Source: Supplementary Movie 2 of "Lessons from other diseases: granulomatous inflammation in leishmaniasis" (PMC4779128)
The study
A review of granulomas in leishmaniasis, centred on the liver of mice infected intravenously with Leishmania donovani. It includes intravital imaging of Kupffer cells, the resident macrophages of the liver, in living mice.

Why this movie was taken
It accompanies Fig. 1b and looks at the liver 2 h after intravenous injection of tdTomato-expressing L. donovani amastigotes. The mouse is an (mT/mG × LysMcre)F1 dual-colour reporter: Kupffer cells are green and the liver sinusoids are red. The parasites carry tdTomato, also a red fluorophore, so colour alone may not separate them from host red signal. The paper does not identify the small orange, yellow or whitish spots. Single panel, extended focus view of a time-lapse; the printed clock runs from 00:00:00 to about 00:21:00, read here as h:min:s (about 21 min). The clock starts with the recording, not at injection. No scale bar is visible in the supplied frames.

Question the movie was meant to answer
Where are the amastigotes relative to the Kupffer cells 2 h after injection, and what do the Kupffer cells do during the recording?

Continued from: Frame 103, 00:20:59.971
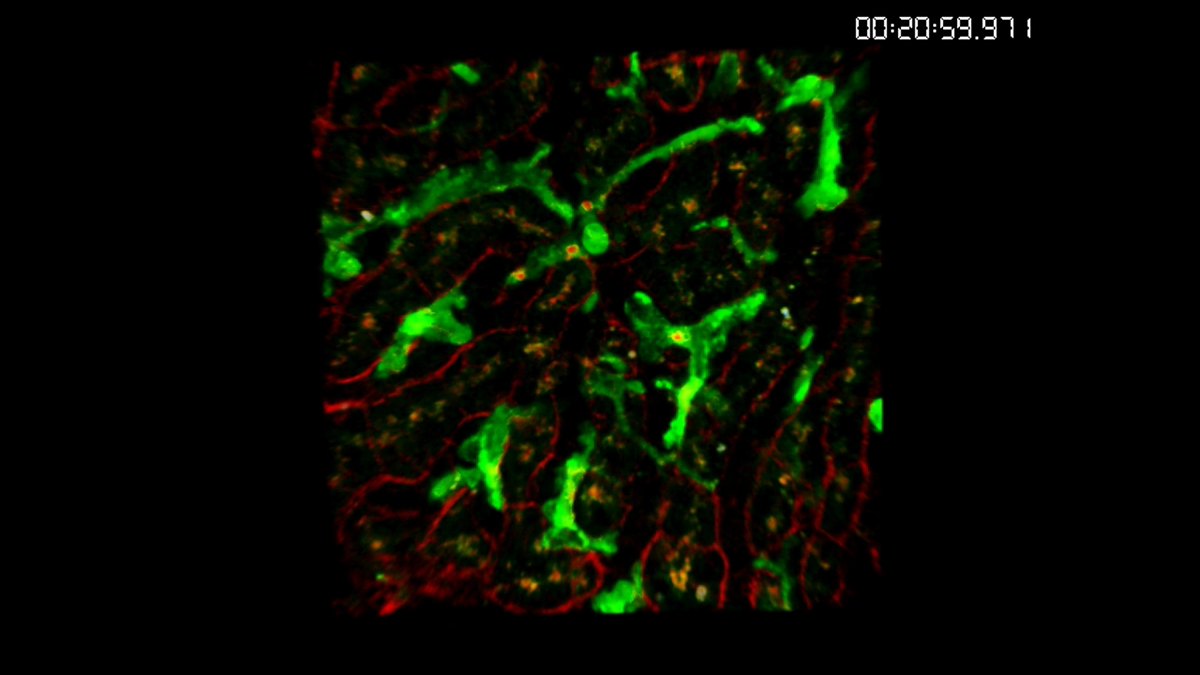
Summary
Kupffer cells filter blood from fixed positions inside the sinusoids, while smaller GFP-positive cells, probably neutrophils or monocytes, crawl among them; LysM-Cre marks both in blood (PMC5705560). At 00:00, Tomato-range spots already overlapped the central, long and short Kupffer cells, so any capture came before the recording. By 2:30 compact cells were moving independently of the tissue, and from then on many touched, flattened over and left Kupffer cells, the faster ones crawling about a body length in 30 s. One contact on the curved Kupffer cell lasted about two and a half minutes (18:00-20:30). The central cell repeatedly extended and withdrew lobes, though some apparent lobes were probably overlapping visitors. The small GFP-positive piece beside its lower arm stood apart from 00:00 and kept its place, so it was not shed. Visitors hid or dimmed the short cell's inner spot at 3:30, 6:00, 8:00 and 12:00, and each time it came back in place. The central spot crept about one spot width toward the branch point between 6:30 and 17:00, relative to the surrounding vessels, while remaining in the cell body; the long cell's spot and the short cell's inner spot did not move comparably. No uptake, release or handover was visible.

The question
The movie answers partly. The best candidate amastigotes are compact Tomato-range spots overlapping Kupffer cells: in the central cell's body, at the long cell's end and at both ends of the short cell (00:00, 17:30, 21:00). Each is a little under half as wide as a rounded visiting leukocyte, so one or a few amastigotes or a large host vesicle would fit. Their persistence fits capture before recording, and particles elsewhere were internalised by Kupffer cells within about 10 min (PMC9525399). But host Tomato shares their spectrum, and extended focus cannot distinguish inside from above or below. A companion movie with similar labelling also shows a Tomato-range spot in a Kupffer cell; whether that animal was infected is not known here, so an uninfected control is still needed. Parasites elsewhere, including among the unidentified specks, cannot be excluded. The movement question is answered more clearly: Kupffer cells keep their stations and reshape their edges, while visiting cells come and go (6:00, 12:00, 17:30). Healthy Kupffer cells also move protrusions around a static body (PMC9525399), so this need not be a response to infection. No Kupffer cell is seen engulfing a parasite.

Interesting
First, crawling cells repeatedly stop on Kupffer cells. The slender right-hand cell, compact and bright at 6:00, is thin again at 12:00 and 21:00, as a fixed cell with transient visitors would be. Contacts are fairly certain; attraction by infection is a guess, since crowding in narrow channels could suffice. Ly6G and monocyte labels, uninfected controls and adhesion blockade would test this.

Second, visitors cross or approach candidate parasites without visibly removing them. This could mean the cargo is inside and inaccessible. I am moderately confident about the lack of visible transfer, but not about internalisation. A spectrally distinct parasite, a lysosomal marker and single z-planes would test it.

Third, the central spot's shift could reflect slow transport of a parasite-containing vacuole, or the cell body moving around it. The shift itself is fairly certain, since nearby vessels and most of the other spots do not share it; the cause is a guess, and a change in depth could contribute. 3D tracking, with actin or microtubule inhibition, would help.

